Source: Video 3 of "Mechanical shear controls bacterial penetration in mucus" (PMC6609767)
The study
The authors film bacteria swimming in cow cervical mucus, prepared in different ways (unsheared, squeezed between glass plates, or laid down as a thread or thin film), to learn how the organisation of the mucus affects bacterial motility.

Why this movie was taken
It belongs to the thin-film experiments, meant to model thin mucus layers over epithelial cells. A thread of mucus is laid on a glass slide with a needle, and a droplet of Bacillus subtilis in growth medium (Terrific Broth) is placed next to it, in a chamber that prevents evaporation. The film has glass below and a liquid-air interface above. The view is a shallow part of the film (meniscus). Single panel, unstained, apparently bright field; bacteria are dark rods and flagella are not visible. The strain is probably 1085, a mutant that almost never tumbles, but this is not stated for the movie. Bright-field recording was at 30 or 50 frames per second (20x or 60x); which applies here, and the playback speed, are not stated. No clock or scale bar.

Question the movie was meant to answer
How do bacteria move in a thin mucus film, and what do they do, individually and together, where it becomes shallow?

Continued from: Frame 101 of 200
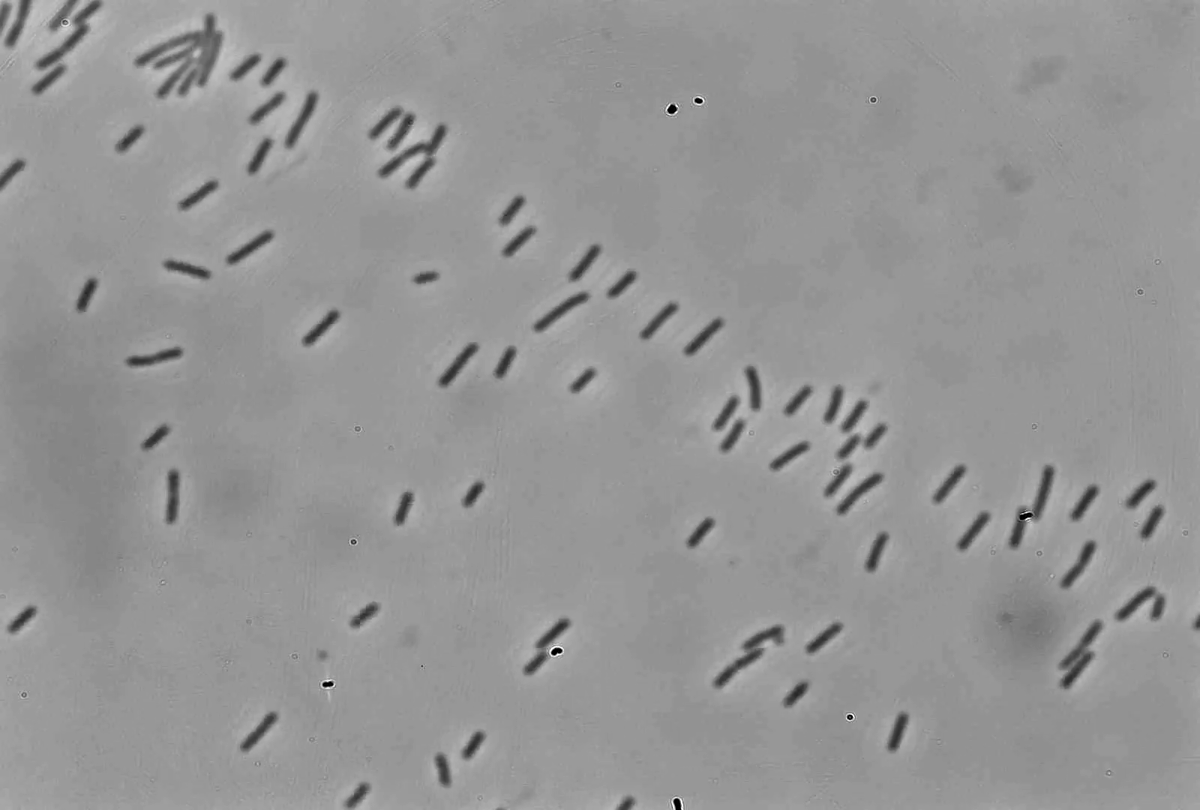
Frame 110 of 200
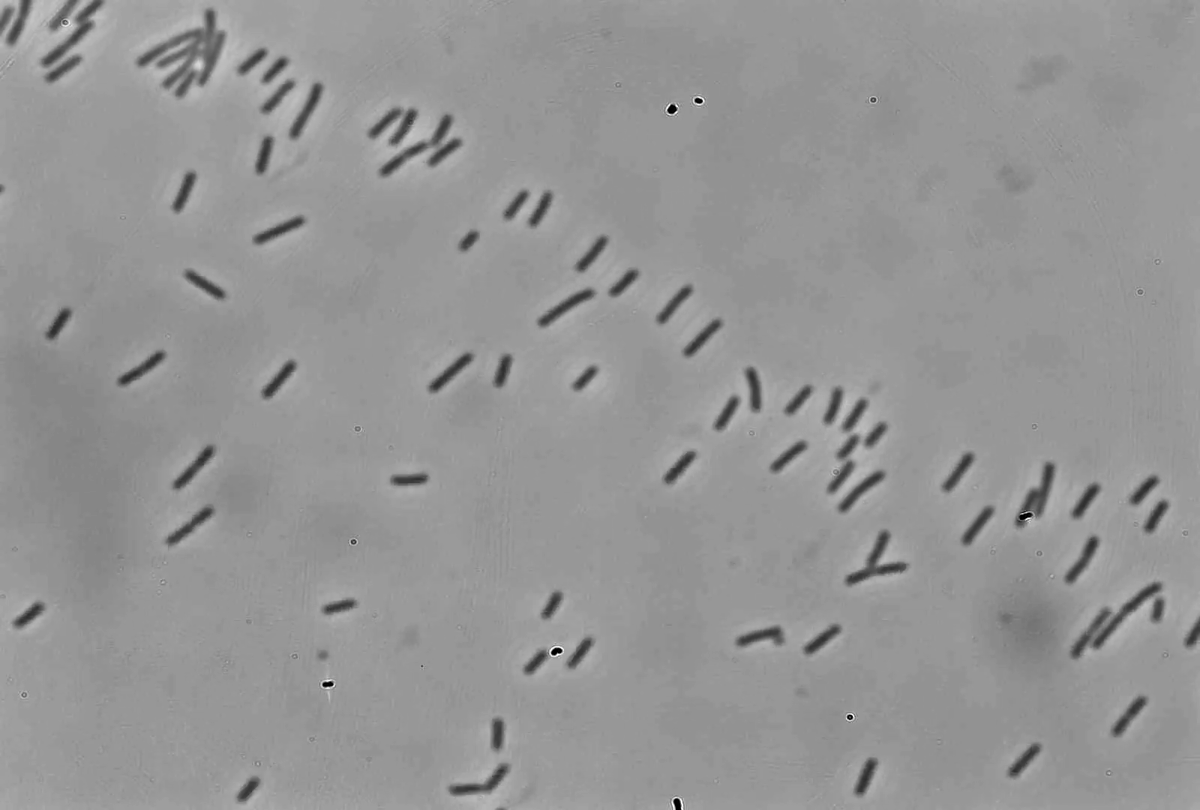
Two-way traffic at the margin still comes from individually propelled bacteria. The swimmer that had halted well short of the front now backs straight out, reaching more than a body length per frame with its axis unchanged, so a reversal needs neither the margin nor a neighbour to push against. A rod also backs out of the pair behind the central cluster, about tripling its speed as it enters deeper film. Meanwhile a rod that had rested against an anchored cell leaves and swims toward the band. It passes the second retreating rod about a body width away, and both continue in opposite directions, so side-by-side proximity alone does not bind moving cells; any capillary attraction is weaker than their thrust here.

Contact can redirect a cell, however. A long, kinked rod slides past two deep-film cells, strikes a short one behind the band and swings nearly crosswise, probably because its front stalls while its rear keeps pushing.

At the margin, one rod catches up and lies beside its neighbour, and another slides forward to line up behind a longer cell. A short cell that had lain across the common direction turns into it and creeps bandward, probably after detaching from the glass. The slow, long retreating rod still crawls, and the front row edges outward by about a tenth of a body length.

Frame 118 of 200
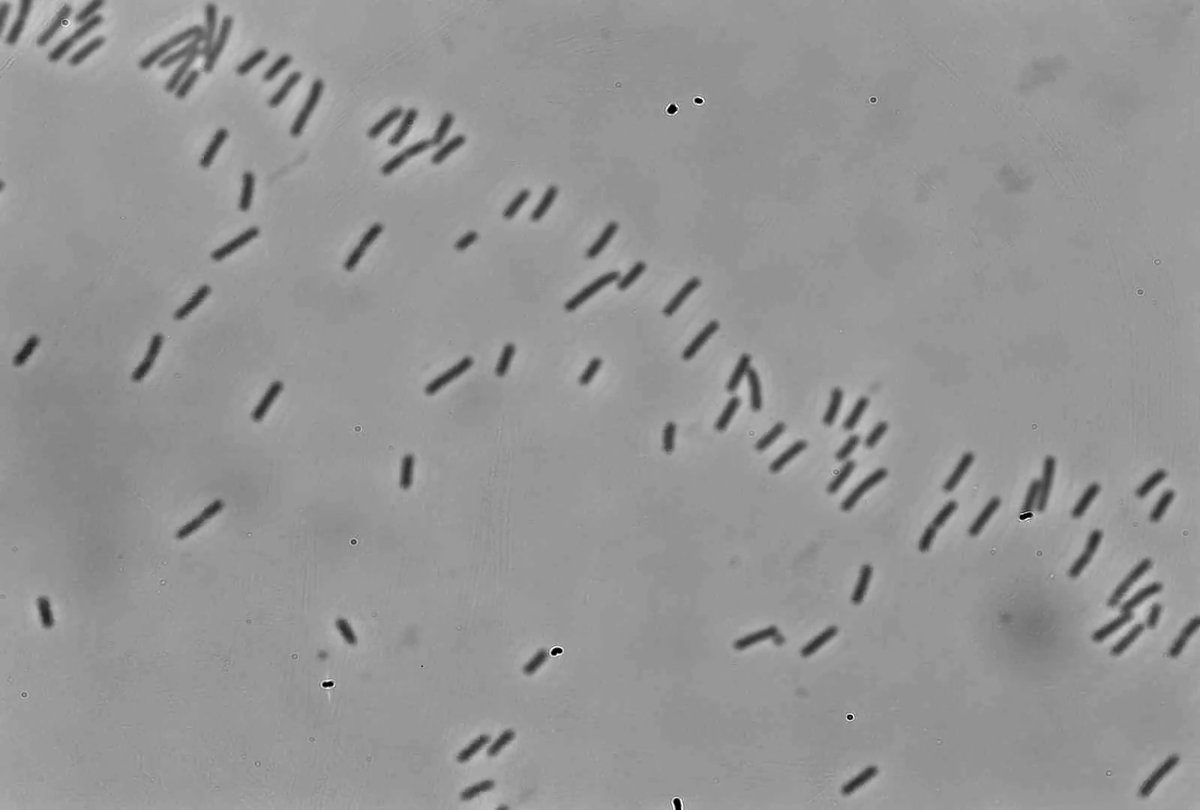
Contact redirects bacteria only briefly while their thrust and surroundings still favour the shared direction. The kinked rod thrown crosswise swings back, separates from the short cell it struck, and advances to park beside a margin cell; its former partner backs away by roughly a body length. My last note made that redirection sound more lasting than it was. Aligned mucin or the depth gradient could have steered the rod back.

Farther back, a swimmer draws alongside a nearly stationary rod, slows somewhat, slides past and speeds up again toward the band. Capillary attraction, if present, is too weak there to hold it; close-range drag could explain the brief slowing.

The margin keeps exchanging cells: one rod passes a neighbour and wedges against the bent front cell, while another, parked there since about frame 34, backs out to lie beside a rod behind it. Long parking therefore need not be permanent. Several deep-film cells pivot, one through about a quarter turn, probably tethered to the glass. The front row, still creeping, now lies well over a body length beyond its starting line.

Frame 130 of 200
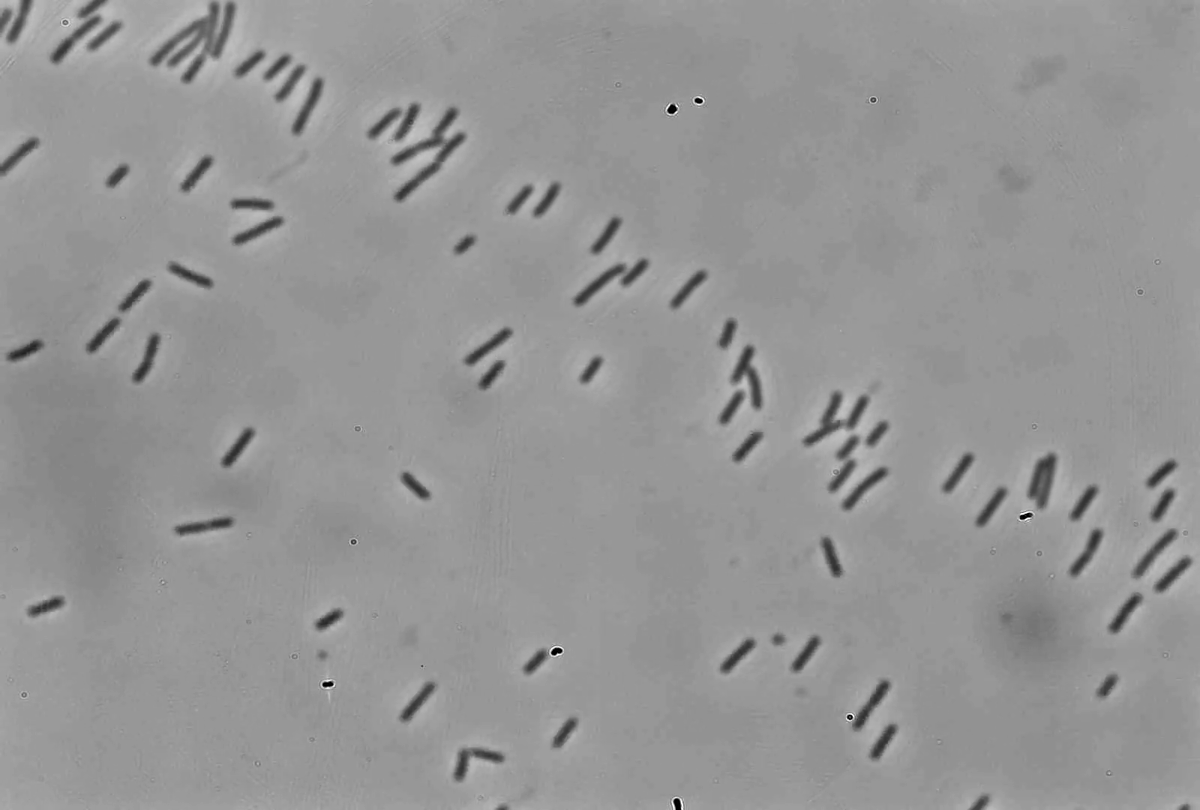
The margin recycles its space: as one bacterium leaves, another takes nearly its place. A front rod backs out with almost no change of axis, slowly at first, then at about a body length per frame through deeper film. A short cell from behind turns into the shared direction, slows progressively and creeps in near the vacated spot.

Two other short rods show the same rule in mirror image. One leaves the band speeding up and then holds a steady pace; the other comes in along a nearly parallel path and slows as it nears the band. They pass in opposite directions, so drag that eases with depth, plus individually reversed thrust, still explains unobstructed swimmers best. The kinked rod that had parked also backs out, its two halves hinging as it accelerates, as expected of an undivided pair.

The staggered group at the far end of the band breaks up as several members retreat, so crowding does not hold them. Elsewhere a longer rod docks at an angle against a cluster. Anchored deep-film cells keep turning, probably tethered to the glass, and the front row inches outward by about a tenth of a body length.

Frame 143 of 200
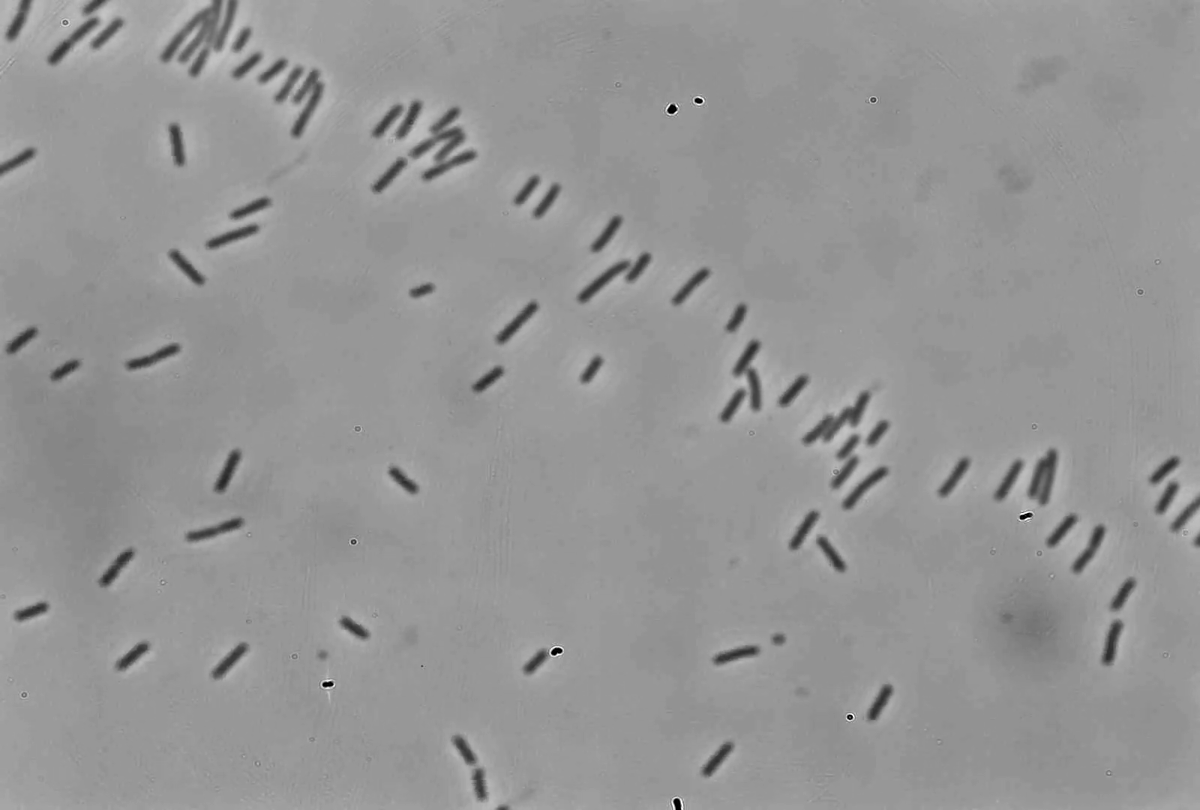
Anchored bacteria now act as obstacles on the way to the margin, but passing ones. A rod behind the upper band strikes a pivoting cell lying crosswise and advances slowly while touching it. It then clears the cell, speeds up by more than half and slides past a parallel pair without pairing. It slows steadily to a crawl behind a band cluster. Contact thus slows a swimmer briefly, whereas the shallow film stalls it progressively.

Nearby, a rod retreating from the band meets an oncoming swimmer, and the two lie side by side for about a frame. The swimmer apparently continues and docks, while the other halts, turns and later drifts bandward, though their contact leaves identities slightly uncertain.

Attachment can also begin mid-escape: a short cell leaving the band slows, then swings almost in place, probably because a flagellum or its body stuck to the glass. A different rod, already well behind the band, retreats ever faster, consistent with easing resistance.

Arrivals tighten several clusters, and the front row edges outward by about a tenth of a body length without any cell breaking ahead.

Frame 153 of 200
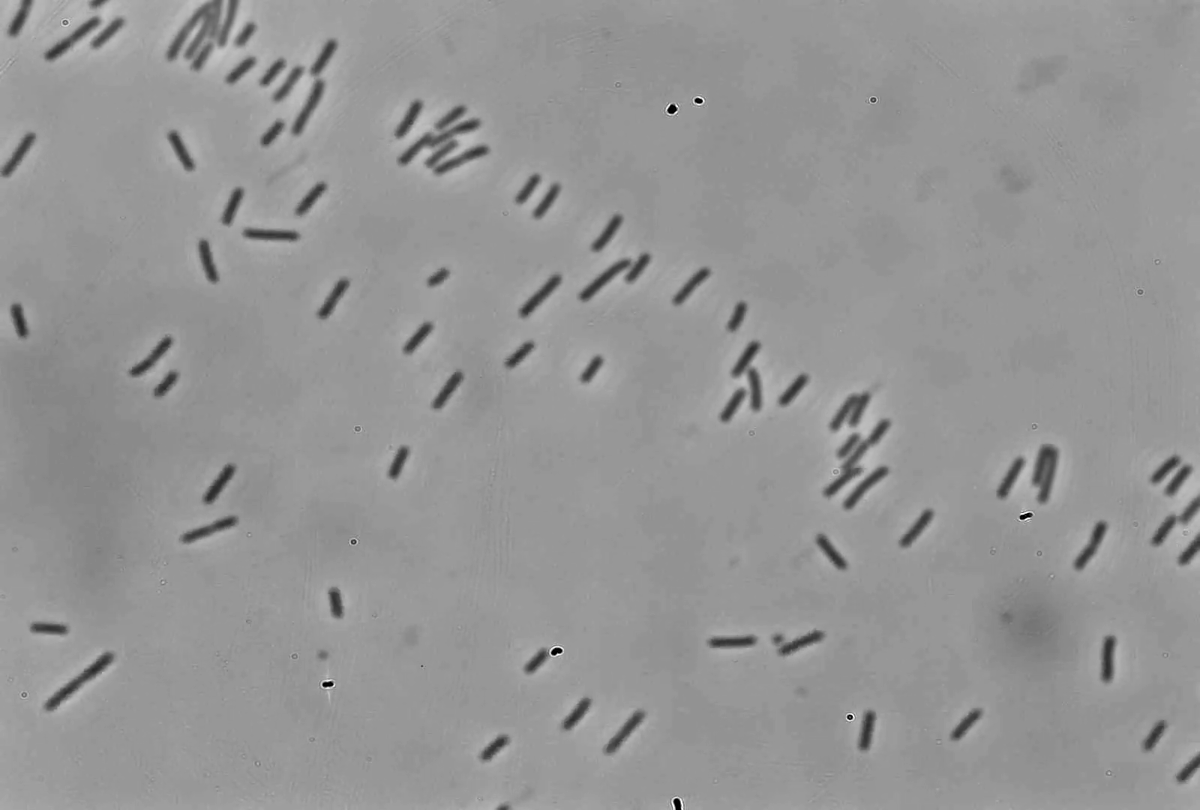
Swimmers cross the deep film largely unimpeded by anchored bacteria, but contact can deflect them. Three run toward the margin on nearly parallel tracks at just under a body length per frame. One skirts an anchored cell almost without slowing; another slows modestly while overlapping a pivoting cell, then speeds up, leaving it in place. The darker overlap suggests that one body passes over the other, so the film there is probably deeper than one cell, unlike the margin. Elsewhere a swimmer strikes a different anchored rod, slows, swings toward that rod's axis and slides past on a shallower course, probably steered by body contact.

At the margin, turnover continues. A rod leaves the dense cluster, tripling its speed within a few frames and then holding a steady pace, while a rod from behind creeps in. The neighbouring cluster makes a similar exchange. This again fits reversed thrust against drag that falls with depth. The creeping front row now lies about two body lengths beyond its starting line.

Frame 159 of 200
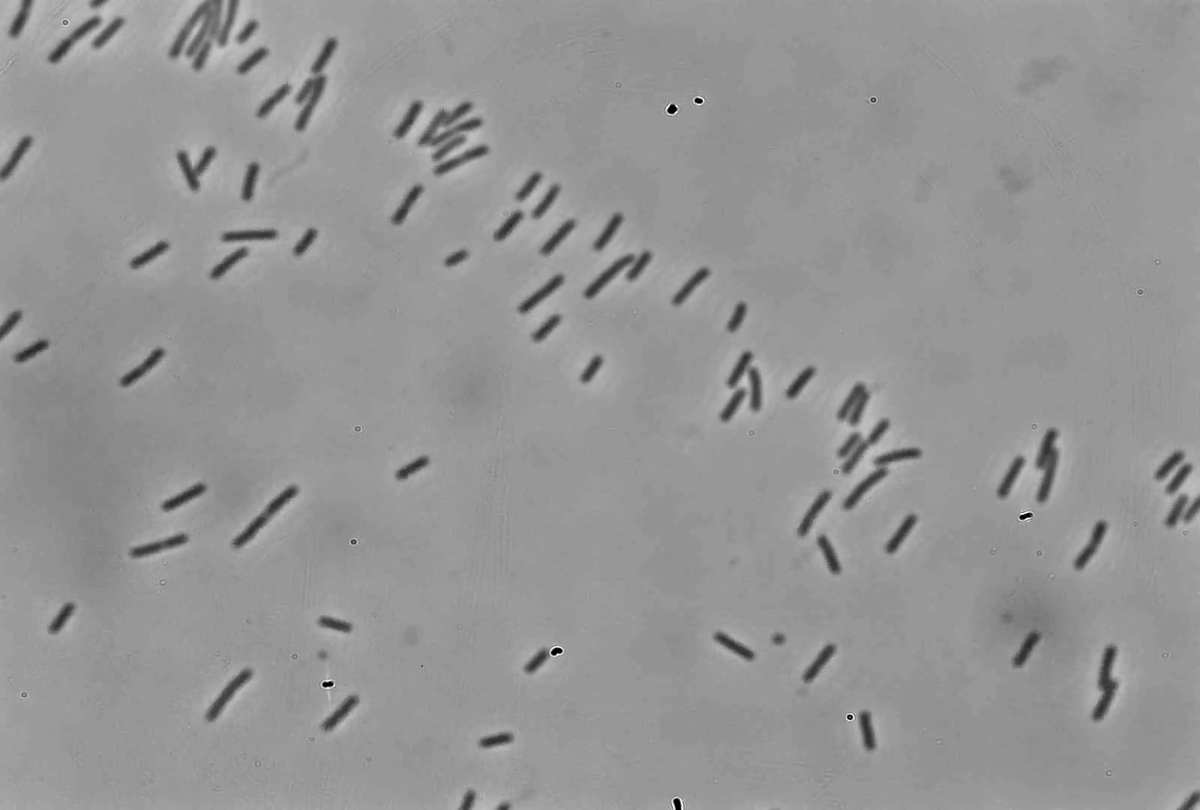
Anchored bacteria act as obstacles with differing outcomes for moving cells. A rod retreating from the band strikes a crosswise cell, swings almost parallel to it and slides off its far end. Its path tilts gradually back toward the shared direction as it slows, so contact probably steers it and aligned mucin or the depth gradient then turns it back. Another retreating rod stops against a different anchored cell, while a short swimmer passes the end of the crosswise cell and continues bandward.

In deep film, two neighbouring rods part in opposite directions, again showing separate thrust. A long swimmer alternates between bent and nearly straight without losing pace; it is probably a kinked cell pair rolling as its body counter-rotates against its flagella.

Three swimmers slow progressively near the margin. In the lower dense cluster, one rod moves forward and turns nearly crosswise, deflected along the edge rather than breaking through. Elsewhere the front row keeps inching outward.

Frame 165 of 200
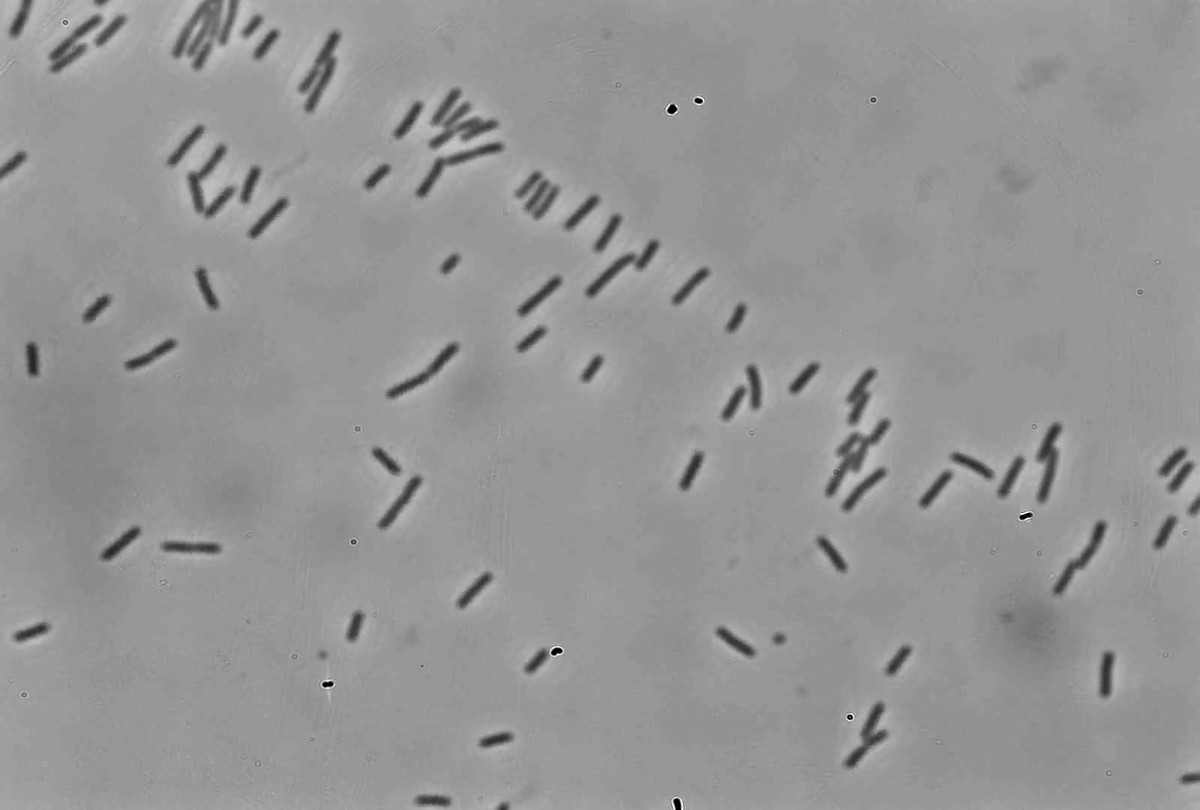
A stalled bacterium can escape sideways along the margin as well as backward. The rod turned crosswise in the lower dense cluster leaves it, creeping about a quarter body length per frame, and swings parallel to the edge until it reaches the next cells. It probably keeps pushing where depth changes least. Any aligned mucin is therefore no strict track, though the sideways push could also come from neighbours.

In deeper film, one anchored cell trades captives: a short rod slips off it and resumes its retreat, while another retreating rod slows and stops against it. As the freed rod passes, a nearly stationary cell abruptly starts bandward beside it. That contact may have freed it from the glass, but a chance detachment or motor change is equally possible.

The anchored cell that lay crosswise behind the upper band swings into the shared direction, so it was a movable obstacle.

At the margin, a third rod slots between a side-by-side pair, while another rod backs out elsewhere. The front row gains roughly another sixth of a body length and lies more than two body lengths beyond its starting line.

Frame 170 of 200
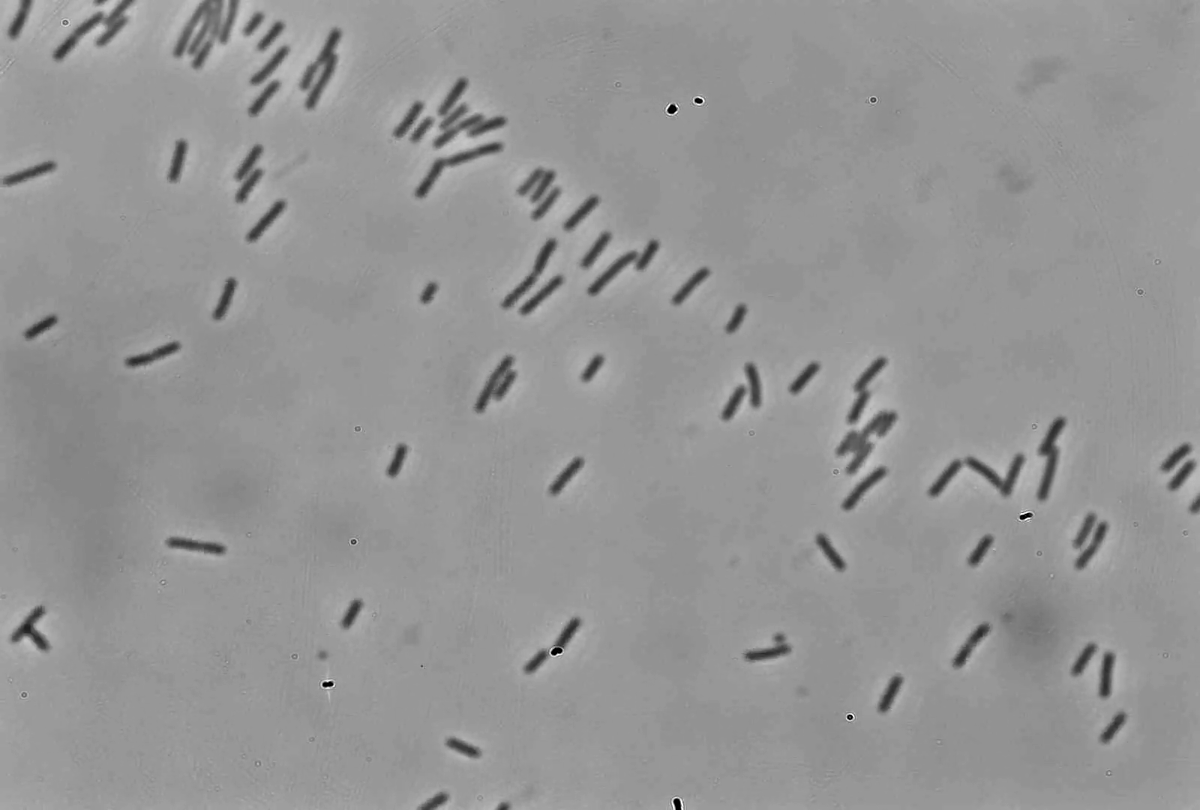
The bacteria's opposing thrusts can cancel as well as carry them past each other. A short rod backing away from the margin speeds up, then meets a longer swimmer nearly head-on; they slide alongside and almost stop as a pair. Each probably blocks the other, with capillary attraction perhaps helping. By contrast, two unobstructed rods nearby travel steadily in opposite directions, and a third retreats faster as it leaves the band.

The long bent swimmer's kink flips side and back as it advances, supporting a rolling, kinked cell pair. It slows and docks beside a rod behind the margin.

Behind the upper band, two members of a loose group swim off to the edge, slowing as they arrive, while two others stay side by side. Another rod in deeper film turns more than a third of a revolution in one sense, probably tethered. Elsewhere a retreating rod strikes an anchored cell, which swings.

The crosswise rod's sideways escape ends against its neighbour. Front-row rods inch outward by about a tenth of a body length.

